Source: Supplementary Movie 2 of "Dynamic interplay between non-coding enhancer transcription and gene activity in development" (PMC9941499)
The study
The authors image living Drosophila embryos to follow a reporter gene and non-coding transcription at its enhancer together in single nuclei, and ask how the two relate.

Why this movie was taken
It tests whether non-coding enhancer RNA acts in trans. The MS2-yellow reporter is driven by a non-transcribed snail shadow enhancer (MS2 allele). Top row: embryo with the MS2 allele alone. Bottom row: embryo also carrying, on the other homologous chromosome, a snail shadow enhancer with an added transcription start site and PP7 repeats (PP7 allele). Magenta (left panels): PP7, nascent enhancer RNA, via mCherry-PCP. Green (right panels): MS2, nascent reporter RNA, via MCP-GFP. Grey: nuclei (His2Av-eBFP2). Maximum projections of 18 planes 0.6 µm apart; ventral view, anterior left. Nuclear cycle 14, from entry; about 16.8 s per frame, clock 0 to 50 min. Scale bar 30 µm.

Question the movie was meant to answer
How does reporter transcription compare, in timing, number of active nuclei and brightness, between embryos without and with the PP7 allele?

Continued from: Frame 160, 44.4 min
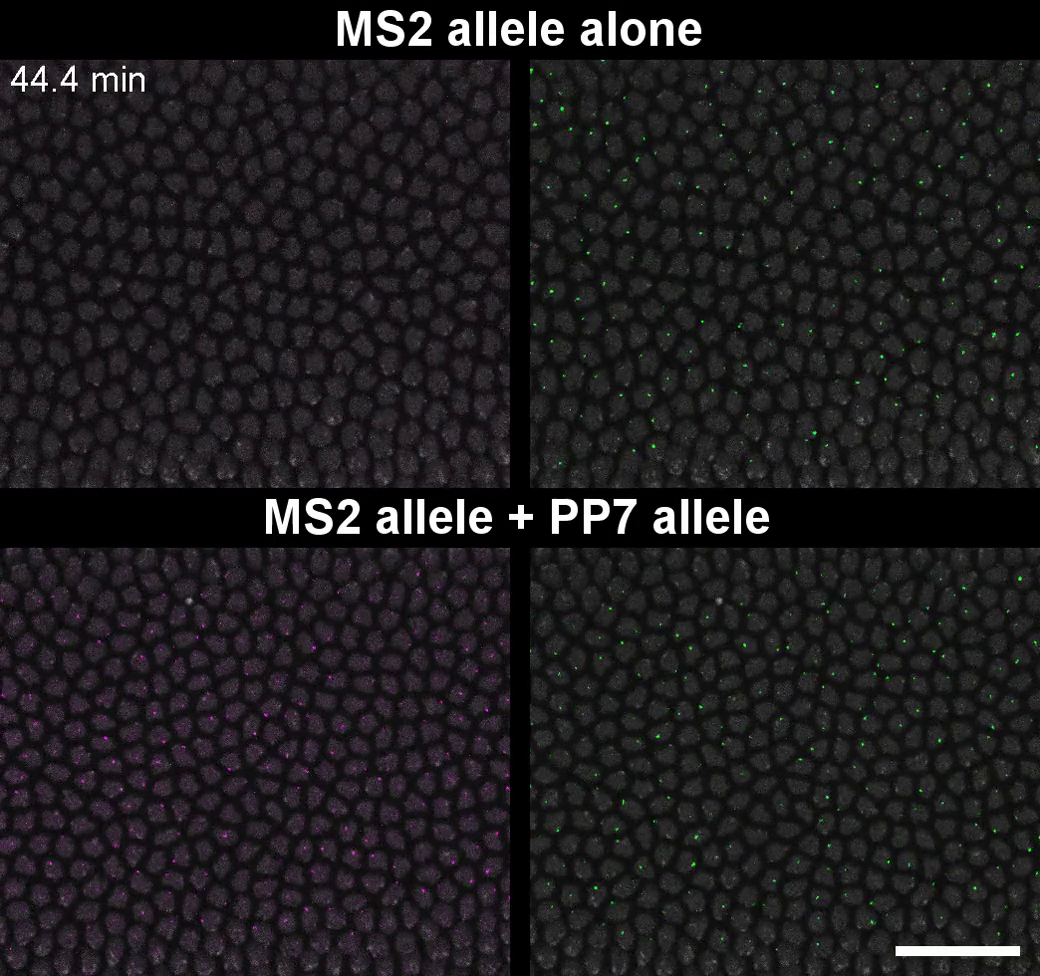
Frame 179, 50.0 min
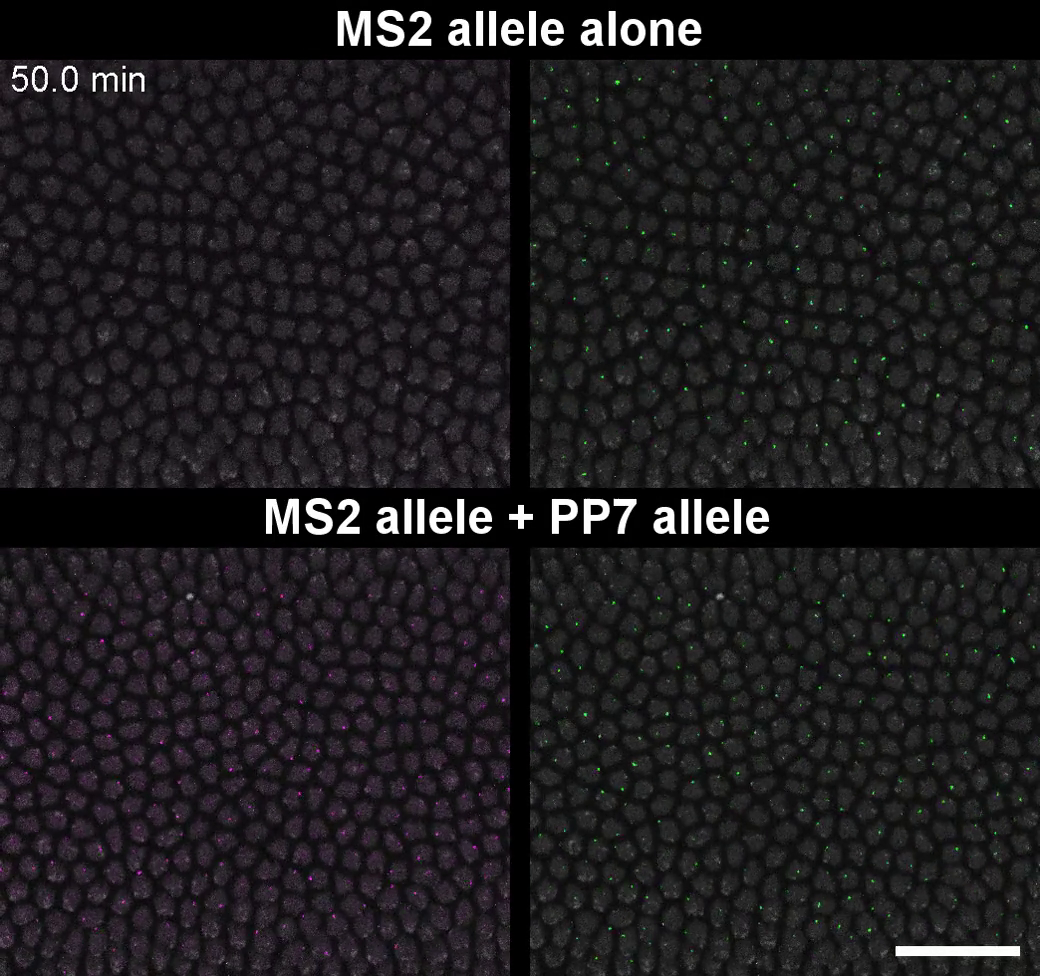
Both embryos are still transcribing as cycle 14 nears its end, but output is easing rather than shutting down. The MS2-only embryo falls from about 150 spots near 48 min to roughly 130 at 50.0 min, too brief a change to call shutdown. The PP7-carrying embryo keeps about 140 to 150 spots, with few strong ones. Enhancer RNA also declines, from about half to about 40% of nuclei, so both enhancer copies weaken together, perhaps as shared activators or enhancer competence change. Across the field a smaller fraction of nuclei is active with the PP7 allele, about 28% against 36%, but near the midline the two are similar.

Over the whole movie, the PP7 allele coincides with a slower start that takes about 20 to 25 min to make up, mostly through later recruitment of lateral nuclei. Active loci reach similar brightness for most of the cycle, and activity near the midline is matched from about 20 min onward. The movie therefore gives no support for a strong trans effect of enhancer RNA; the early lag may reflect staging or alignment, a modest loss is not excluded, and effects in cis are not tested here.

Nuclei along the lateral margins now look elongated and crowded in both embryos. The tissue is probably shifting or tilting there as gastrulation approaches, though curvature could contribute and no furrow is visible.

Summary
In the ventral blastoderm, the snail shadow enhancer, bound by Dorsal and Twist according to other work, drives bursts of reporter transcription that coat proteins mark as spots at the locus. Both embryos enter cycle 14 silent, probably because mitosis cleared nascent transcripts. MS2 spots appear by about 2 min without the PP7 allele and about a minute later with it. At 6.4 min about 25% and 10% of nuclei are active, and at 12.8 min about 27% and 20%. Near the midline the embryos match from about 20 min, and across the whole field only around 28 to 30 min, when activity peaks at about 40% or more of nuclei. Lateral nuclei of the PP7-carrying embryo join last. Enhancer RNA becomes visible at about 3 min, only where the PP7 allele is present, spreads to about half of nuclei by 38 min, then eases after 45 min. Single nuclei flicker on and off throughout, and neither embryo shuts down. Nuclei turn from round to angular from about 32 min, some 3 min later in the PP7-carrying embryo, and by 50.0 min they elongate and crowd along the lateral margins, probably as cellularization completes and gastrulation approaches.

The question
The movie answers partly. With the PP7 allele, reporter onset is about a minute later and recruitment is slower: about 40% of nuclei have fired at least once by 12.8 min, against about 70% without it, and 93% against 98% by the end. The brightest spots are comparable, so the early deficit is in how many nuclei fire rather than how strongly. Near the midline, activity is matched from about 20 min to the end; across the whole field the PP7-carrying embryo falls slightly behind again after about 42 min. This argues against a strong trans effect. Transcription through the enhancer in cis, in another movie of the study, leaves very few reporter spots. The early lag is probably at least partly staging, since the PP7-carrying embryo starts with smaller nuclei and changes shape later, and another reporter embryo without enhancer transcription recruits nuclei about as slowly. One embryo per genotype cannot exclude a modest effect, and other work finds that a second snail shadow enhancer on the homolog lowers reporter output without delaying its onset (PMC9311490). Replicates aligned by stage and domain are needed.

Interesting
The homologous alleles neither meet nor burst together. MS2 and PP7 spots in one nucleus lie about 2.2 to 2.8 µm apart and come within 0.6 µm in about 3 to 7% of cases, as chance predicts, whereas repeats placed on one allele do so in over 90%. Near the midline, nuclei show both RNAs as often as independent firing predicts. I am fairly sure, though depth is lost in projection; tracking labelled loci in three dimensions would test it.

Diffuse PCP builds up inside nuclei only in the PP7-carrying embryo, from about 13 min, and more near the midline than at the margins where PP7 spots are sparse. Released enhancer RNA might be retaining PCP there. Confidence is moderate; PP7 single-molecule FISH and PCP embryos with matched dose but no repeats would test it.

Both RNAs are sparse along both lateral margins of the PP7-carrying embryo early on and fill in over the cycle, as reporter activity also does in the other embryo. Activator reaching threshold later near the mesoderm border could explain this, although tilt could contribute. I am fairly sure of the pattern but less so of the cause; imaging Dorsal or Twist alongside the spots would test it.

